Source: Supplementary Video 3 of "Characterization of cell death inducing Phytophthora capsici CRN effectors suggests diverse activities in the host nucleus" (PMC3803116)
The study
The authors express three CRN effector domains from this plant pathogen, already known to cause necrosis when over-expressed, in Nicotiana benthamiana leaves. They compare the cell death each causes, its effect on immune responses, and where each protein sits in the cell.

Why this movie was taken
It is one of four viability controls for the imaging work (three CRNs and a free-GFP control). Leaves were infiltrated with Agrobacterium (final OD 0.05) carrying EGFP-CRN83_152 and the epidermis was filmed live 48 h later. Single panel: transmitted light (grey) overlaid with fluorescence. Green is the EGFP-CRN83_152 fusion. A blue signal is also visible; the paper does not say what it is in this movie. Confocal, 40x water dipping lens, 1.2x zoom; scale bar 20 µm. 40 frames; the frame interval is not stated and no clock is printed.

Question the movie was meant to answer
At the time of imaging, do cells expressing CRN83_152 look alive or not, judged by whether there is any movement inside them in transmitted light?

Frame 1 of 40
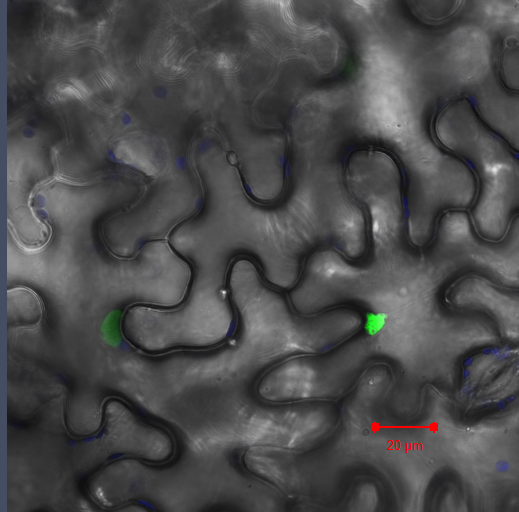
The tissue is living leaf epidermis: jigsaw-shaped pavement cells interlocking along lobed walls, with a stoma at one edge. In such cells a large vacuole normally presses the cytoplasm into a thin layer against the wall, crossed by strands. Myosin motors on actin normally drag organelles through that layer, which takes ATP and intact membranes, so streaming is a practical sign of life.

Agrobacterium has delivered the gene for EGFP-CRN83_152, and the experiment asks whether cells making this necrosis-inducing effector still stream at 48 h. The fusion is concentrated in a few compact bodies, most likely nuclei, with little visible in the surrounding cytoplasm. One, about 12 µm long, is dim, smooth and flattened against the wall; another is smaller, much brighter and ragged, with dark gaps. That difference could reflect expression level, chromatin reorganisation or a nucleus nearing death; a third, faint one lies out of focus. The unassigned second signal marks small bodies lining the walls and clustered in the guard cells, so it is probably chlorophyll in plastids.

The pavement cells keep smooth outlines with no obvious shrinkage or browning. Since walls hold their shape after death, this only argues against gross collapse. Viability remains open until later frames show whether granules and organelles move.

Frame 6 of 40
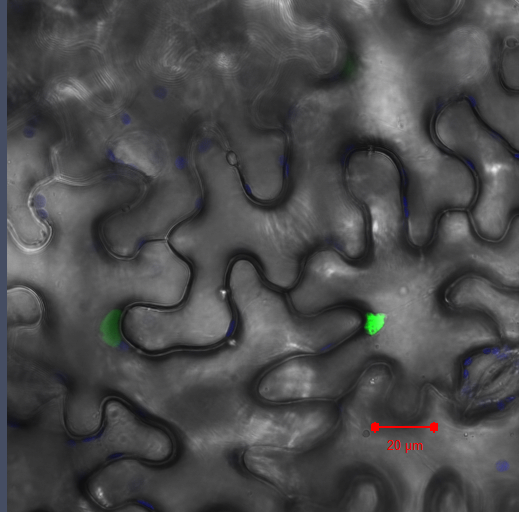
Organelles are already moving in the cell with the brightest EGFP-CRN83_152 nucleus, which is the first sign that its cytoplasm is alive. A small dark granule in the peripheral cytoplasm below the nucleus travels about 5 µm toward it in five nearly straight steps, passing the neighbouring lobe. A fainter granule just below the nucleus, present from the start, shifts by about 1 µm. A thin strand runs from the nucleus to the opposite wall, as cytoplasmic threads across the vacuole usually do. A path this straight is what myosin pulling along actin would give, although flowing cytoplasm could also carry the granule, and without a frame interval no speed can be given.

Fine granules also change place in other cells, including the one above the narrow central lobe. Presumed nuclei, walls and most plastids hold still apart from a very slow common drift, so that drift is not the cause. The fusion stays in the same compact bodies and is not detectable in the strand.

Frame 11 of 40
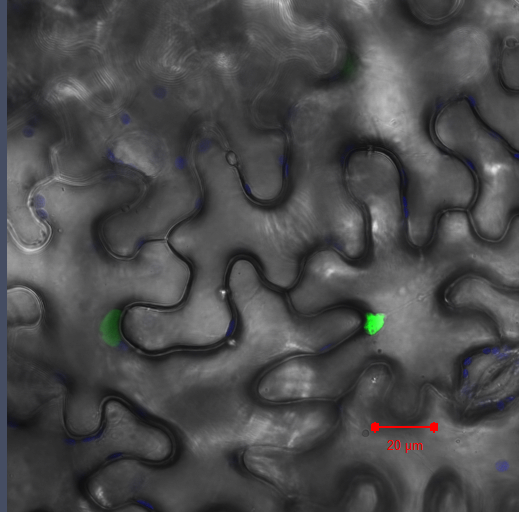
Cargo now moves toward the brightest EGFP-CRN83_152 nucleus from two sides, which makes a living cytoplasm much more likely in this cell. On the strand that joins the nucleus to the opposite wall, a refractile swelling, probably one or more organelles in a bulge of cytoplasm, leaves the wall end and slides about 4 µm toward the nucleus. Below the nucleus the dark granule emerges from the shadow of the neighbouring lobe and covers about 6 µm in the same sense, while the fainter granule ahead of it advances 1–2 µm. Myosin hauling organelles along actin inside the strand and the cortical cytoplasm would produce such steady approaches; a bulge of cytoplasm flowing along the strand is the nearest alternative. A round body beside the strand stays put, so neither drift nor refocusing explains the runs.

Nothing clearly moves right beside the dimmer, flattened nucleus. Near the faint third nucleus a thin oblique strand becomes clear. The bright nucleus keeps its ragged outline and the fusion stays within it.

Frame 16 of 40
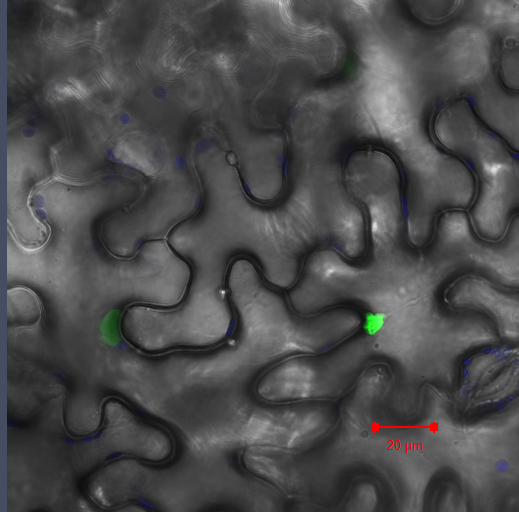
The strand of the cell with the brightest EGFP-CRN83_152 nucleus keeps carrying its cargo inward, as a living, energised cytoplasm would. The refractile swelling slides another 3 µm toward the nucleus and lengthens along the strand, as expected if organelles or cytoplasm string out on the track. The dark granule below gains nearly 2 µm, mostly in one early step, then almost stalls, while the fainter granule ahead of it closes on the nuclear edge. A much fainter speck nearby only jitters by about 1 µm with no approach, which is closer to what Brownian motion gives and shows the difference. Stop-and-go for one cargo beside steady travel for another fits separate motor attachments better than one bulk current.

The cell traced to the dimmer, flattened nucleus also shows movement away from that nucleus. At the mouth of the narrow lobe a blurred, ring-like body shifts about 2 µm deeper into the cell, and a granule thickens on a thin oblique strand. The fusion stays confined to the same nuclei, without visible leakage.

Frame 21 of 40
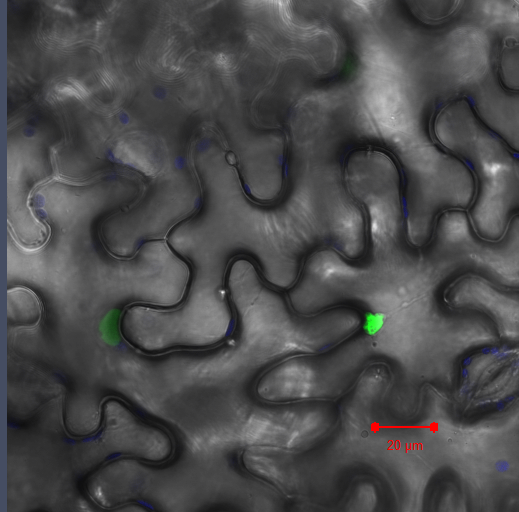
Cytoplasmic transport now shows in the cell with the dimmer, flattened EGFP-CRN83_152 nucleus as well. Its outline can be followed from that nucleus under the neighbouring lobe into the narrow central lobe. There the granule shifts only about 1 µm until frame 19, then steps along the thin oblique strand, now sharp on either side of it, to end roughly 2 µm farther from the lobe tip. Below it the blurred, ring-like body moves on another 3 µm in the direction of the main cell body, and small bodies regroup along another strand under the lobe. Independent moves by several organelles need working motors and an intact vacuole membrane more than they need a focus change, although the ring-like body is itself out of focus and its identity is unknown.

In the cell with the brightest nucleus, the swelling on the strand slides a further 3 µm inward, while the granule below shifts by less than 1 µm. The fusion remains in the same nuclei without visible leakage.

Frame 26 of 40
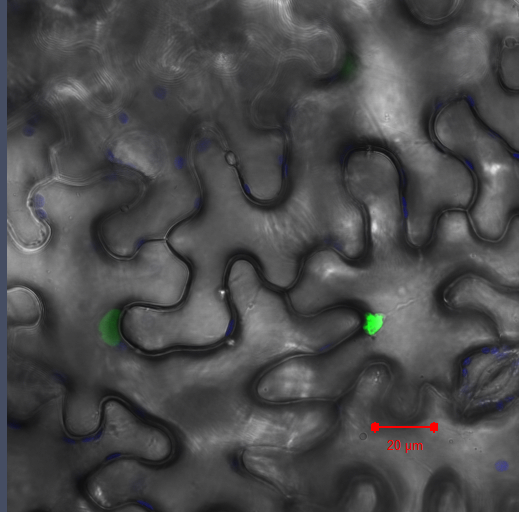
The cell with the brightest EGFP-CRN83_152 nucleus delivers one cargo to the nuclear edge. The dark granule travels another 2 µm or so, fastest over the last two or three frames, until it meets the nucleus in projection. Since the start it has covered about 15 µm without one clear backward step, far too persistent for Brownian jostling, so motor-driven transport, directly or by carried cytoplasm, is the best reading. On the strand the swelling advances about 2 µm more and a second refractile body is now distinct behind it.

The other two expressing areas are active too. In the cell traced to the dimmer nucleus, the ring-like body moves about 7 µm into the cell body, its fastest stretch, while the granule in the narrow lobe stays near its strand. In the area beside the faint third nucleus, a rod-shaped body leaves the wall and runs about 4 µm along a fine thread. The fusion stays nuclear, so a ragged nucleus and an active cytoplasm coexist.

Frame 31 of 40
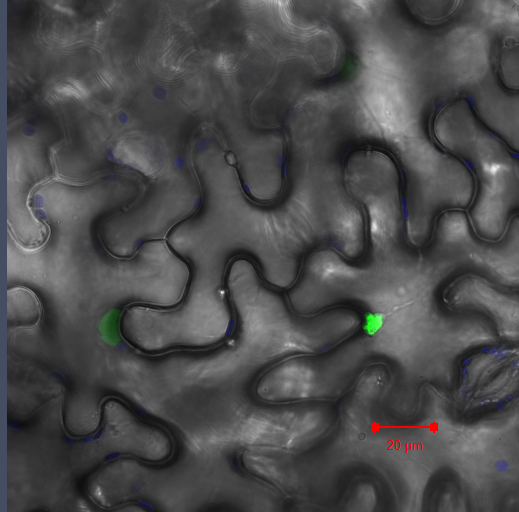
Transport in the cell with the brightest EGFP-CRN83_152 nucleus continues but slows near the nucleus. The leading swelling on the strand gains only about 1 µm, and the second body behind it barely moves. The dark granule stays where it met the nuclear edge. Crowding in the perinuclear cytoplasm, or detachment from the track, could hold cargo there; loss of energy is less likely while cargo elsewhere in the field keeps moving.

That movement is clearest in the area beside the faint third nucleus, where the rod-shaped body runs about 4 µm farther along its thread, away from the wall. If the area belongs to that nucleus, as the visible walls suggest, this third expressing cell is alive as well. In the cell traced to the dimmer nucleus, the ring-like body moves several micrometres deeper before it blurs out. The granule in the narrow lobe is lost around frame 28, leaving faint strands and a few small beads along the wall-ward part. The fusion remains nuclear, with no visible leakage.

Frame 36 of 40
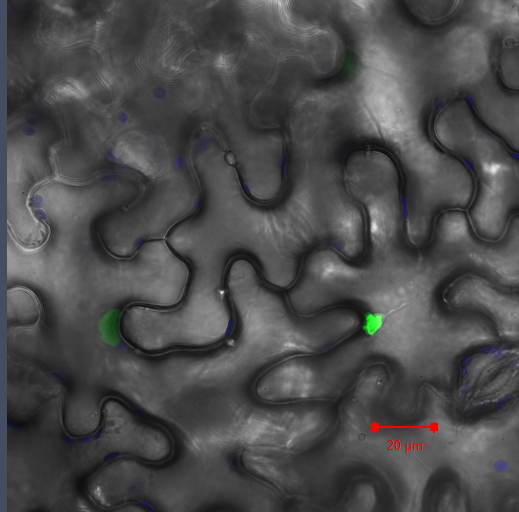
Two refractile bodies keep sliding together along the strand toward the brightest EGFP-CRN83_152 nucleus. The leading one gains about 2 µm and the one behind it 1–2 µm, which continues the inward traffic and shows that this cell is still doing work. Behind them the thread toward the opposite wall is no longer resolved, because cytoplasm has drawn in along the strand or because the thin part has left focus. The dark granule makes no further advance at the nuclear edge.

Beside the faint third nucleus the oblique strand that runs to the rounded lobe sharpens again, and its lobe end swings sideways by nearly 1 µm, as a strand under actin tension in a living cell can do. Fine granules change place around it. In the narrow lobe, a strand near the tip turns into a more branched thread, so the cell traced to the dimmer nucleus is still remodelling. Granules also regroup in a lobe with no detectable fusion. No expressing cell shows visible shrinkage.

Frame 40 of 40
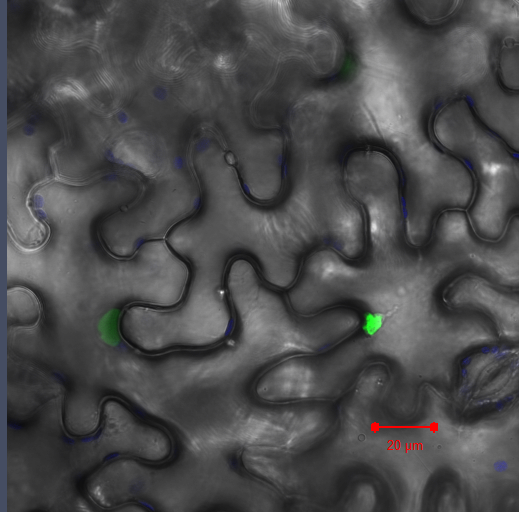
The cell with the brightest EGFP-CRN83_152 nucleus ends with its cargo gathered beside the nucleus. The leading body on the strand gains another 1 µm and lies 2–3 µm from the nuclear edge, and the second closes up behind it by nearly 3 µm, so the strand looks short and beaded. The leader has covered about 15 µm since it left the opposite wall end, with no clear backward step. Near the faint third nucleus the oblique strand thickens and shifts slightly, and granules keep changing place.

Taken together, cells expressing CRN83_152 look alive at imaging. The best evidence is the two long approaches to the brightest nucleus, along the strand and from below. Directed runs in the areas traced to the other two nuclei support the same answer, less securely because they depend on tracing cell outlines. Without a frame interval the vigour of transport cannot be judged. The fusion stays nuclear, without visible leakage or cell collapse, so the ragged nucleus belongs to a living cell. Later death remains possible.

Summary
Leaf pavement cells normally press their cytoplasm into a thin layer around a large vacuole, with strands crossing it. Myosin motors on actin drive organelle movement there, which needs ATP and intact membranes. Here EGFP-CRN83_152 concentrates in three presumed nuclei: one bright and ragged, one dimmer and flattened, one out of focus.

In the cell with the bright nucleus, a strand links nucleus and opposite wall from the start. From about frame 7 to 40 a refractile body slides roughly 15 µm along it toward the nucleus, slowing as it nears, and a second follows. From frame 1 to 26 a dark granule approaches from below by about 15 µm, then stays at the nuclear edge. In the cell traced to the dimmer nucleus, a blurred, ring-like body moves about 15 µm between frames 11 and 29, and a granule steps along a strand at frames 19–21. Near the faint nucleus a rod-shaped body runs 6–7 µm along a thread in frames 23–30. Walls and most plastids nearly hold still. The fusion stays nuclear and undetectable in the strand, whereas free GFP in the study's control movie fills such a strand. No expressing cell collapses.

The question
The cells expressing CRN83_152 look alive at imaging. The evidence is strong for the cell with the brightest nucleus: two cargoes make long approaches (frames 1–26 and 7–40) without clear backward steps, while a body beside the strand stays within 0.1 µm. Brownian motion, drift and focus changes do not explain that; flow of cytoplasm along the strand could, but it too needs a living cell. Evidence is good but less secure for the cell with the dimmer nucleus (frames 11–29) and the faint one (frames 23–31), since both depend on tracing cell outlines. Without a frame interval the movie cannot show whether transport is normal in vigour, or whether these cells die later.

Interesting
1. The brightest nucleus is ragged with dark gaps, while the dimmer one is smooth. Patchy nuclear EGFP and displaced host chromatin are known for this effector, and variants that do not kill still displace chromatin [PMC5947615], so raggedness need not mean dying. A dose effect is my guess, with low confidence, as only two nuclei are in focus. Relating shape to EGFP level in z-stacks of histone-marked nuclei would test it.

2. Cargo approaches the bright nucleus from two sides and gathers there. Perinuclear cytoplasm may capture organelles, perhaps as a stress response, and Agrobacterium infiltration alone can draw plastids toward nuclei in this plant [PMC4062310]; whether these unlabelled bodies respond likewise is unknown. I am confident of the approach but not of capture or cause, because contact is seen only in projection. Organelle markers, timed 3D imaging, an actin inhibitor and Agrobacterium-only leaves would test it.

3. The strand's cargo moves fast at first and slows near the nucleus. Crowding, or fewer tracks near the nucleus, could cause this, or the cell's transport could be weakening. Confidence is low with one strand and no clock. Timed imaging of many strands in CRN83_152 and free-GFP cells would separate these.

